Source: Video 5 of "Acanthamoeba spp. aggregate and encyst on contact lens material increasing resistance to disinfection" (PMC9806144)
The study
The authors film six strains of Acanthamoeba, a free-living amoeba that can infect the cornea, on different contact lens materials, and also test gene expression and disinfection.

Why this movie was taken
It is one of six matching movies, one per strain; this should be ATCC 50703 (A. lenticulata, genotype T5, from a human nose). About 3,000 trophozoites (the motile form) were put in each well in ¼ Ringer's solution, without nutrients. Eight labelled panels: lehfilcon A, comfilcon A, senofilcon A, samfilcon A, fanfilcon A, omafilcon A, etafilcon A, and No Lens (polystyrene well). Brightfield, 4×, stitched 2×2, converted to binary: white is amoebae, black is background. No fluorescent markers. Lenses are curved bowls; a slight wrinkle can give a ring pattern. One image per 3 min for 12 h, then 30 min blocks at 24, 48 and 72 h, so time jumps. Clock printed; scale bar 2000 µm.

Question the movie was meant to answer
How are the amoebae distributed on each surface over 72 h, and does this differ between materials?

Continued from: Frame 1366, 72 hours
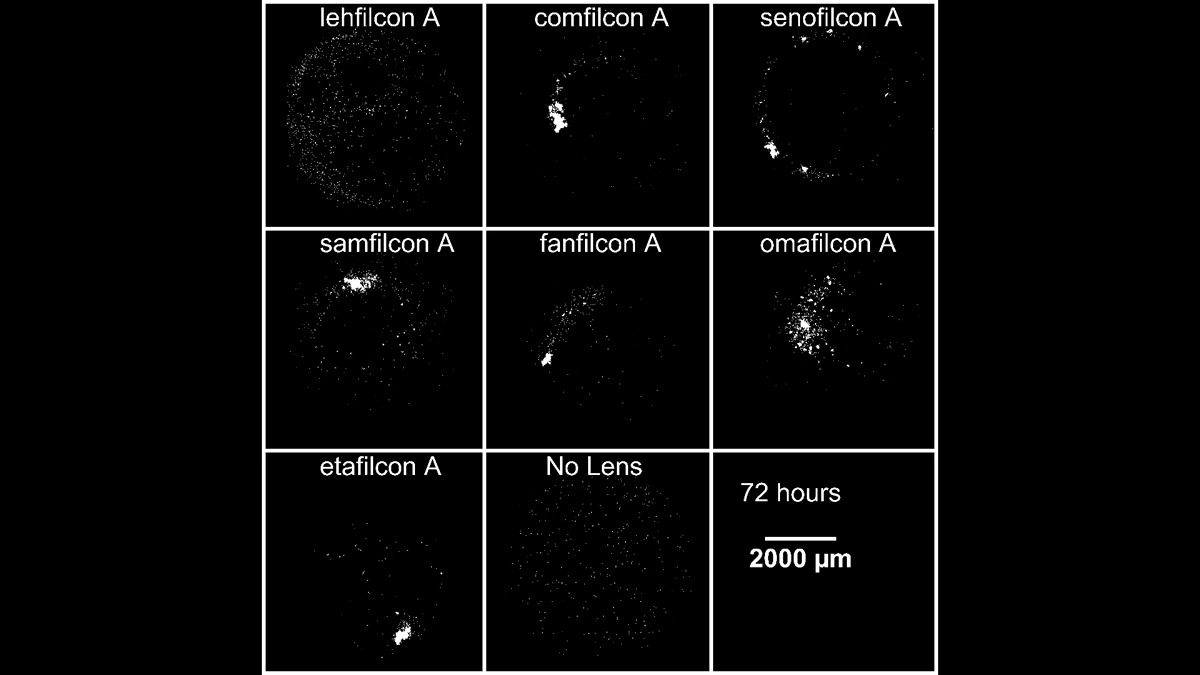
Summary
*Acanthamoeba* trophozoites crawl by actin-driven protrusion and grip both surfaces and, apparently, one another; the balance probably decides whether they roam or gather. Here they had no food, so the grouping is redistribution rather than growth. More cells kept appearing on most lenses until about 00:48 and on polystyrene until about 05:00, through settling or changing contrast. By 00:48 cells on several lenses were forming bands, probably guided by lens shape, and from about 01:03 they began clumping on etafilcon A, then on the other five clumping lenses. By 01:51 beads were merging along the rings. Neighbouring clumps kept fusing, so by 09:06 five lenses each held one dominant mass, while senofilcon A kept several clumps around its ring. Meanwhile cells on polystyrene slowed from nearly 30 µm/min in the first hour to 10 µm/min or less by 12 hours. Overnight every main mass came to cover less area. Most lasted to 72 hours, but they moved, frayed and exchanged cells, and omafilcon A's progressively came apart. Cells on lehfilcon A and polystyrene never formed large aggregates. Attachment strength was not measured, and encystment could not be resolved.

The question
The movie answers the distribution part clearly: it differs between wells from about one hour through 72 hours. The amoebae stay dispersed on lehfilcon A and polystyrene, form multiple clumps around a ring on senofilcon A, and gather mainly into one mass on comfilcon A, samfilcon A, fanfilcon A, omafilcon A and etafilcon A. Omafilcon A's is largely dispersed at 72 hours. The frames at 01:51, 09:06, 24 and 72 hours show this best. Whether the material causes it is answered only partly, because one well per lens cannot separate chemistry from curvature, wrinkling, fluid movement or chance, and the flat polystyrene does not control for lens shape. The companion movies of four other strains help: in the frames compared, lehfilcon A and polystyrene lack large aggregates and comfilcon A and fanfilcon A clump in each, while etafilcon A makes no such mass there. Part of the pattern therefore follows the lens and part depends on strain or well. Clusters often lie on the same side in those plates too, so a shared tilt or flow remains possible.

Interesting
1. Lehfilcon A cells stay separate despite high early density, even when they trace arcs. The pattern is clear, the cause uncertain: firm grip on the lens is one idea, but this surface repels bacteria (PMC10056565). In the paper's companion close-up, an aggregate moved from comfilcon A to lehfilcon A sheds most of its cells within about half an hour, which suggests that cells there let go of one another, although a small core remains. Detachment under measured flow, and replicate lenses of matched shape, would test it.

2. Fanfilcon A's mass slides about 2 mm as one body at both 48 and 72 hours, leaving loose cells behind. Cells probably hold each other more firmly than the mass holds the lens. I am fairly confident of passive transport, since it reaches 140 µm/min, less so of the adhesion ranking. Tracer beads, lens fiducials and a levelled or deliberately tilted stage would test both.

3. Omafilcon A's mass is broken up when filming resumes at 48 hours and more widely at 72. Its core rejoins only locally at 48 hours and not at 72, and the detected area grows by about half between those blocks. Cells may be releasing one another and spreading out, which would imply reversible adhesion. Confidence is moderate, since disturbance of the well could also scatter them. Uninterrupted filming, actin inhibitors, mannose competition and cyst-wall staining would separate crawling, adhesion and encystment.

